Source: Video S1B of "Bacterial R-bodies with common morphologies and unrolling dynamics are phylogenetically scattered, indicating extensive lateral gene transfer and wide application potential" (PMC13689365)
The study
R-bodies are large protein inclusions made by some gram-negative bacteria, a ribbon rolled up as a spiral, known to change shape when the chemical environment changes. The authors isolate R-bodies from several species, compare their form by electron microscopy and their genes, and film their response to acid, alkali or detergent.

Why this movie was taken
It belongs to the light microscopy series on the dynamics of isolated R-bodies. These come from Caedimonas varicaedens, a bacterium living in the macronucleus of Paramecium caudatum; no living cells are being tested. The sample lies between two cover slips, and an equal volume of NaOH (0.5 M stock) is added as the trigger. Single panel, phase contrast, no fluorescent marker. Videos in the study were recorded at 60 or 120 frames per second; which rate applies here, and the playback speed, are not stated. No clock is printed. Scale bar 10 µm. A second video carries the same caption.

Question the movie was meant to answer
Does the shape or length of an isolated R-body change after NaOH is added, and if so, how and over what time?

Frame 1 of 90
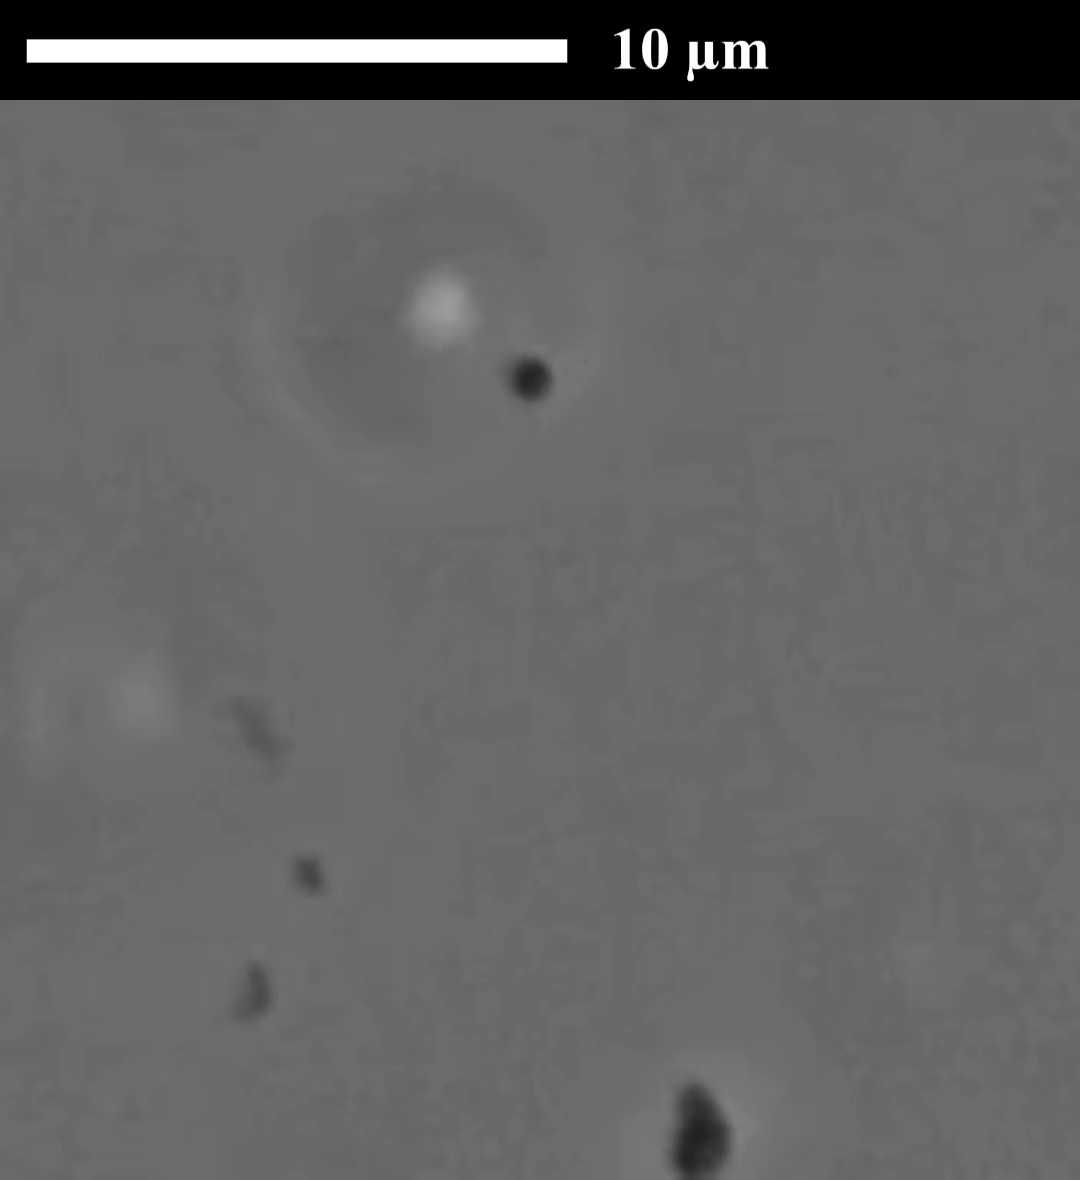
The system is a cell-free protein machine: an R-body, a long ribbon assembled from small Reb proteins and wound into a hollow coil. In Caedimonas varicaedens the coil forms inside the bacterium, which lives in the Paramecium macronucleus. R-bodies were first recognised through the killer trait of this species and of Caedibacter taeniospiralis (PMC13430693): when a sensitive paramecium ingests a shed bacterium, the coil extends in the food vacuole, and this is thought to penetrate membranes and help deliver toxin (PMC3583457). Unrolling needs no ATP; the assembled ribbon probably holds strain that a change in its chemical surroundings can release. Acid is the well-known trigger for the R-bodies of Caedibacter taeniospiralis, which roll up again when pH rises (PMC3583457). The same study also films this species' R-bodies opening in acid, so NaOH asks whether alkali can release the coil as well.

At present no extended ribbon is visible. Several compact, phase-dense bodies, roughly 0.6 to 1.5 µm across, lie apart from one another, a size compatible with rolled R-bodies seen in different orientations, although phase contrast alone cannot separate them from remnants of the preparation. The fainter, elongated one may be tilted, out of focus or already loosened. The larger dense mass at the field's edge could be an aggregate. Whether alkali has reached these bodies cannot yet be told.

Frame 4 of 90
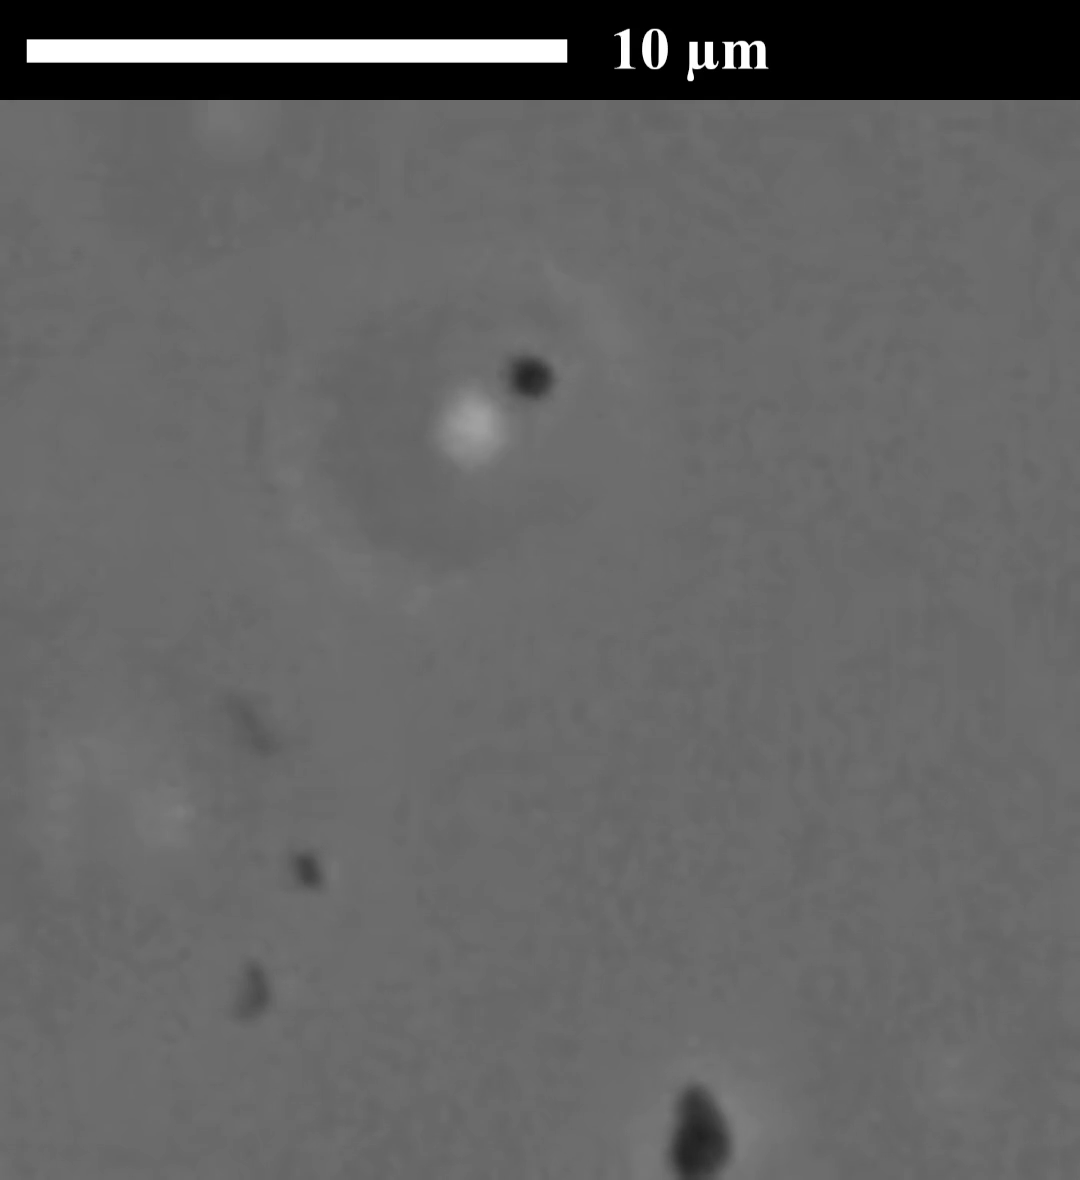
The R-bodies have not visibly unrolled: the compact, phase-dense bodies keep their size and outline, and no ribbon or tube projects from any of them. The coils, if that is what these bodies are, are still holding their strain, either because alkali has not reached them at a sufficient concentration or because the ribbon has not yet responded.

What does move is the surrounding liquid. Several blurred, bright particles, out of focus and so at another depth, travel about 2 µm in nearly the same direction. Shared drift like this points to flow rather than Brownian motion, and the flow may come from the added NaOH spreading between the cover slips, although the movie cannot show pH. The dense bodies stay in place meanwhile, so they are probably stuck to the glass. The bright particle passing close to the round body leaves it unchanged, so their approach is not an interaction or an extension.

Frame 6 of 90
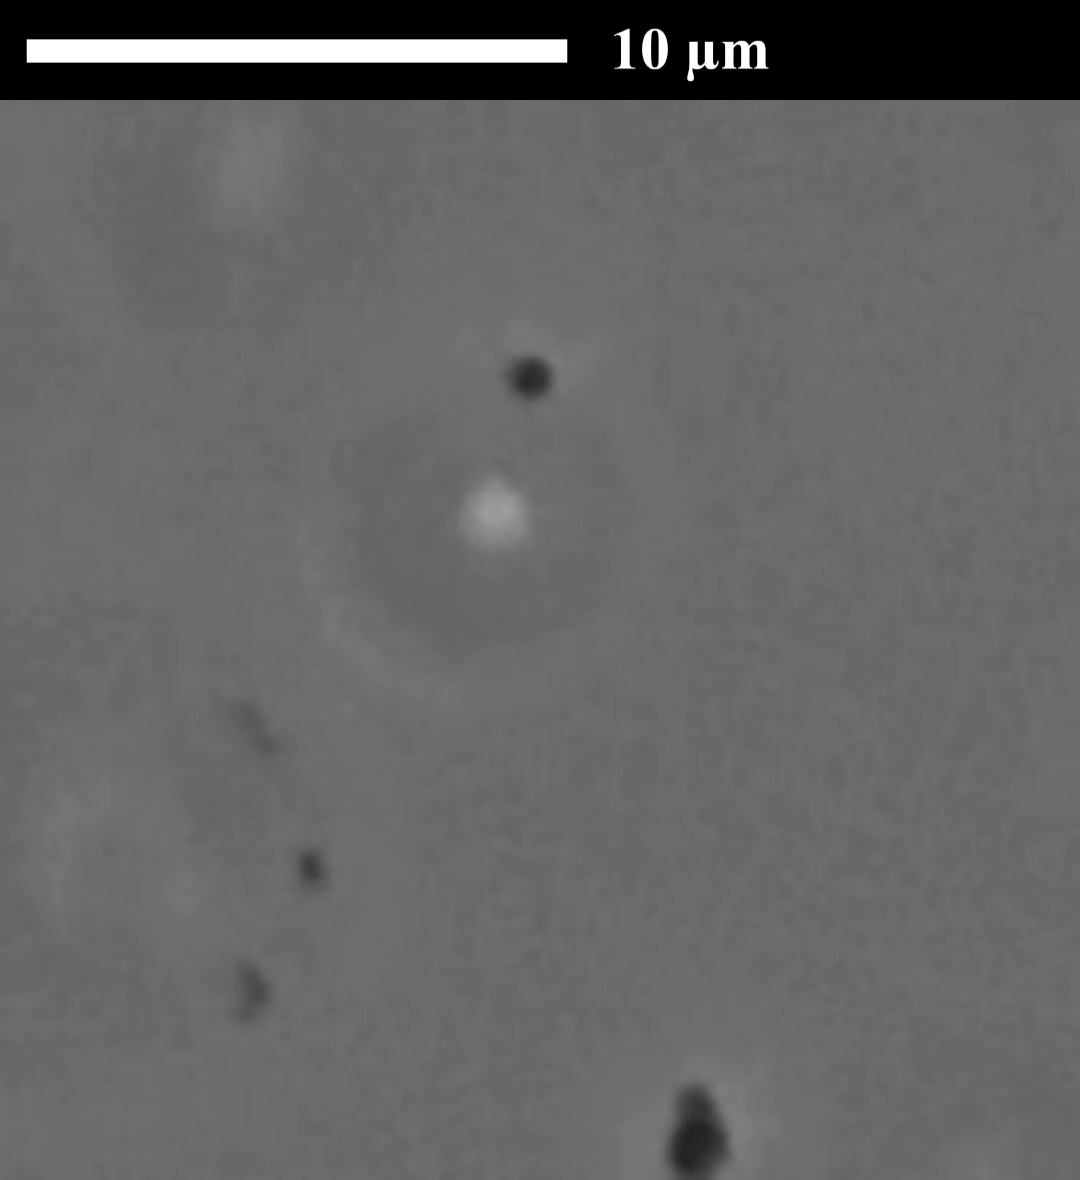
The R-bodies still appear rolled. The round phase-dense body keeps its diameter of about 0.8 µm, and no ribbon or tube emerges from it or its neighbours. The bright out-of-focus particle that had been beside it has moved a further 1.6 µm or so away, at a fairly steady pace and with no visible strand between the two, which supports the earlier reading that they only passed each other at different depths.

The flow therefore continues while the dense bodies hold their places, so drag alone is not enough to pull a coil open here. The smallest body looks slightly more upright and compact, and the large mass near the edge now shows a small lobe above a rounder one. These changes are slight and probably reflect rocking on a loose attachment; the lobes hint that the mass is two bodies in contact. Neither is evidence of unrolling, and whether alkali has arrived remains unknown.

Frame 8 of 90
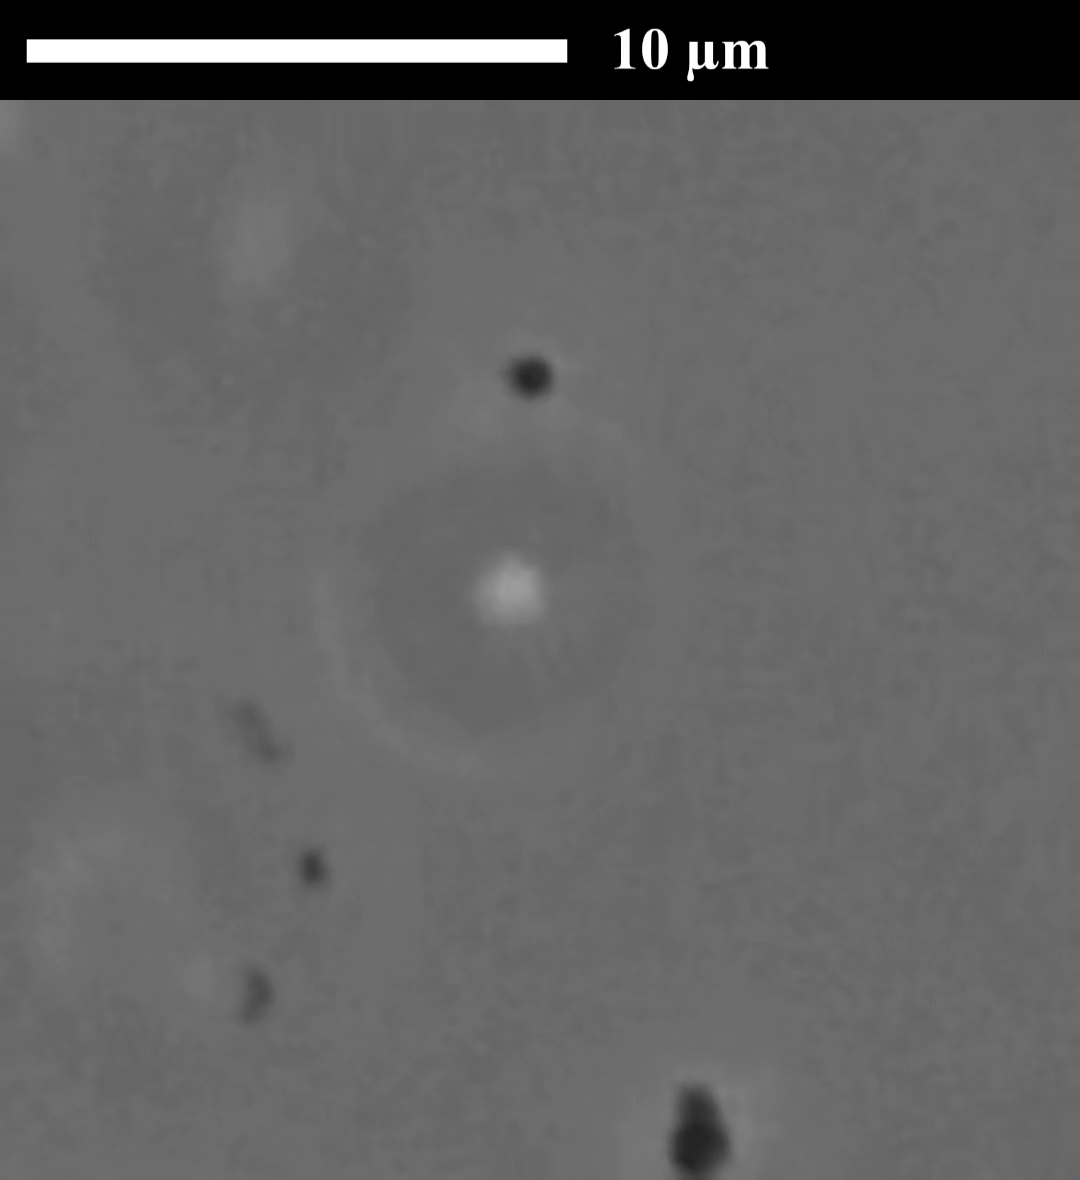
The R-bodies still have not visibly responded. The round phase-dense body keeps its diameter and position, and no ribbon or tube extends from it or the smaller bodies. If these are rolled coils, the contacts between their Reb protein layers are probably still stable in the local chemistry. That could mean either that alkali is still too dilute here or that this ribbon resists it, and the movie cannot yet separate the two.

The liquid keeps streaming past them: the bright out-of-focus particle advances about 1.4 µm at a nearly even pace, and the fainter one behind it keeps up on a similar course, as expected of bulk flow. The two fainter dense bodies shift by only about 0.1 µm, too little to count as unrolling and compatible with slight rocking on the glass. The notch in the large mass is a little less distinct, so its reading as two touching bodies remains tentative.

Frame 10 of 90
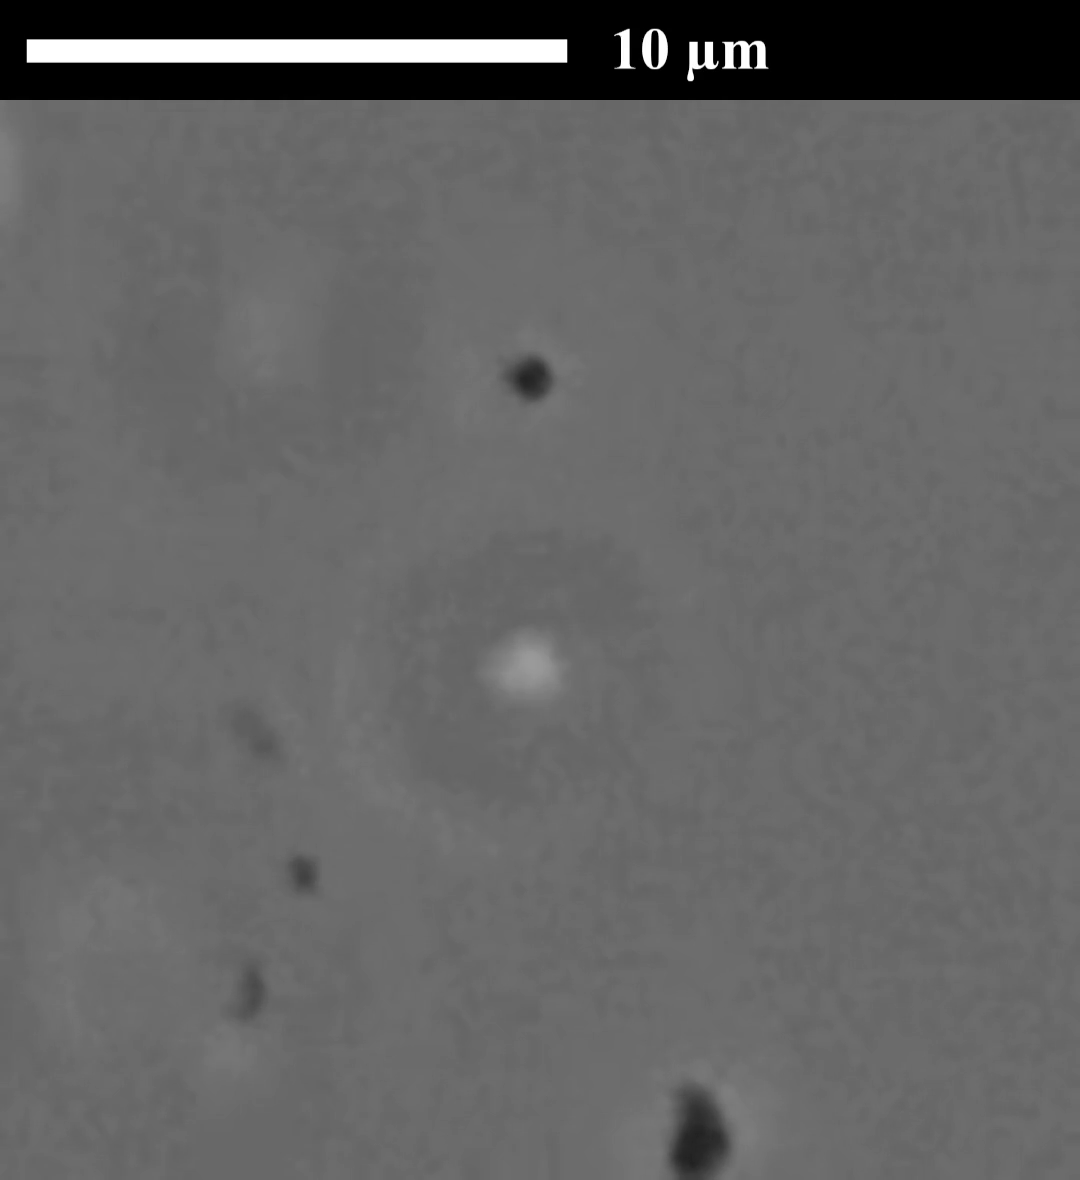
The R-bodies still hold their compact form. The round phase-dense body keeps its diameter of about 0.8 µm and its place, and neither it nor any neighbour puts out a ribbon or tube. If alkali can open this ribbon, the change has not yet begun at a scale phase contrast can show.

Flow past the bodies continues unchanged. The bright out-of-focus particle and the fainter one behind it each advance about 1.4 to 1.6 µm on similar courses, so the liquid, which may be carrying NaOH, is still moving through the gap.

The smallest dense body shifts by about 0.2 µm, against the round body's near-complete stillness, and the one beyond it looks a little narrower and more curved. Both are probably tethered more loosely and are rocking or tilting. A coil turning edge-on could give the same narrowing, so this is not evidence of unrolling.

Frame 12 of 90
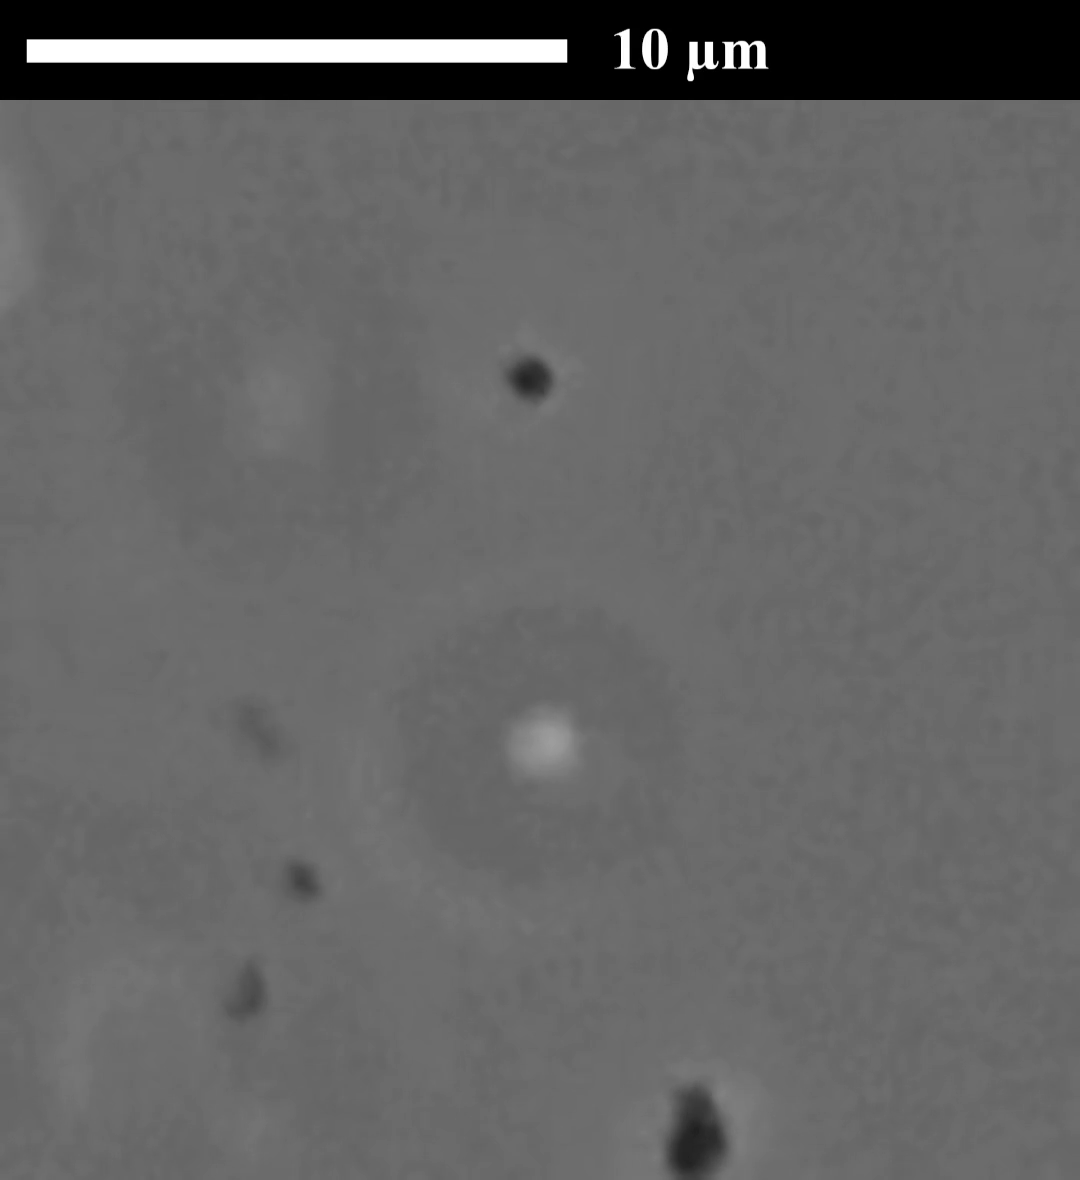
The R-bodies still show no response: the round phase-dense body keeps its width and place, and none of the bodies extends a ribbon or tube. The body that had looked narrower and curved is broader at one end again. Because that change has reversed, it supports rocking or tilting on a loose attachment and argues against early loosening of the coil, which should progress to a longer form.

The smallest body likewise turns to a more slanted pose while staying compact, as a tethered body jostled by flow or thermal motion would. The large mass again shows a small lobe above a larger one, which modestly favours two touching bodies.

The bright out-of-focus particle and the fainter one behind it each advance about 1.4 µm, so flow continues undiminished. Whether it has brought enough alkali to test the ribbon remains unknown.

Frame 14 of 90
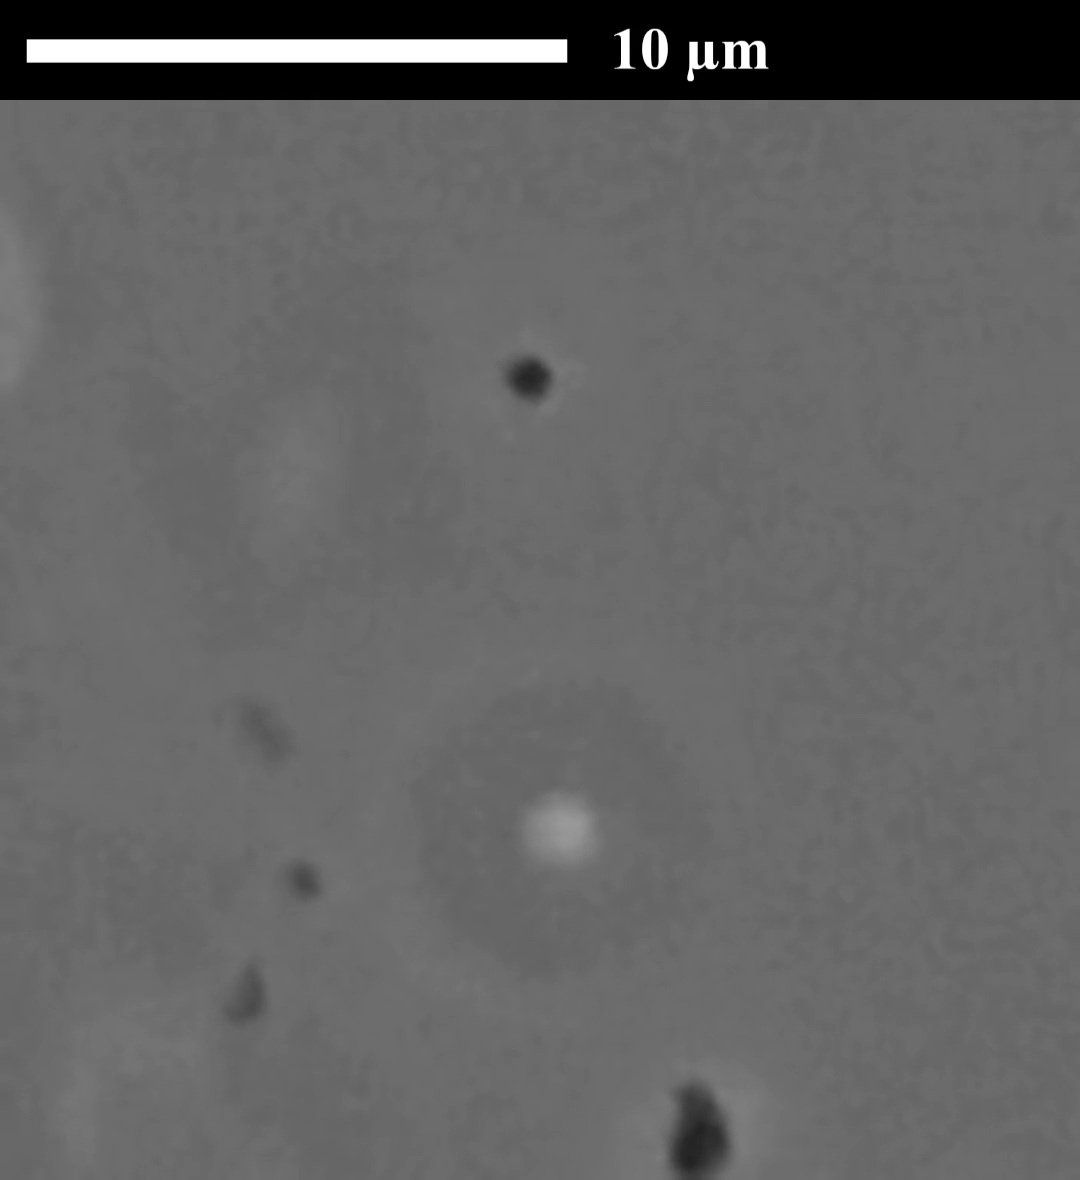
The R-bodies remain compact and show no response to alkali. The round phase-dense body holds its diameter and place, and no ribbon or tube leaves it or its neighbours. The faint elongated body looks slightly more distinct and shifts by only about 0.1 to 0.2 µm, while the smallest one turns from slanted to rounder without lengthening. Both changes fit rocking or a small change in focus of loosely held bodies. An opening coil should instead gain length and keep it.

Flow past them persists: the bright out-of-focus particle advances about 1.6 µm and the fainter one about 1.2 to 1.3 µm, with another at the field's edge moving the same way. The gap between the two speeds is within the error of placing so blurred an object, so it shows no slower layer of liquid. Liquid lying right against R-bodies stuck to glass should nevertheless be nearly still, so hydroxide probably has to cover the last distance to them by diffusion, although that step should be quick over micrometres.

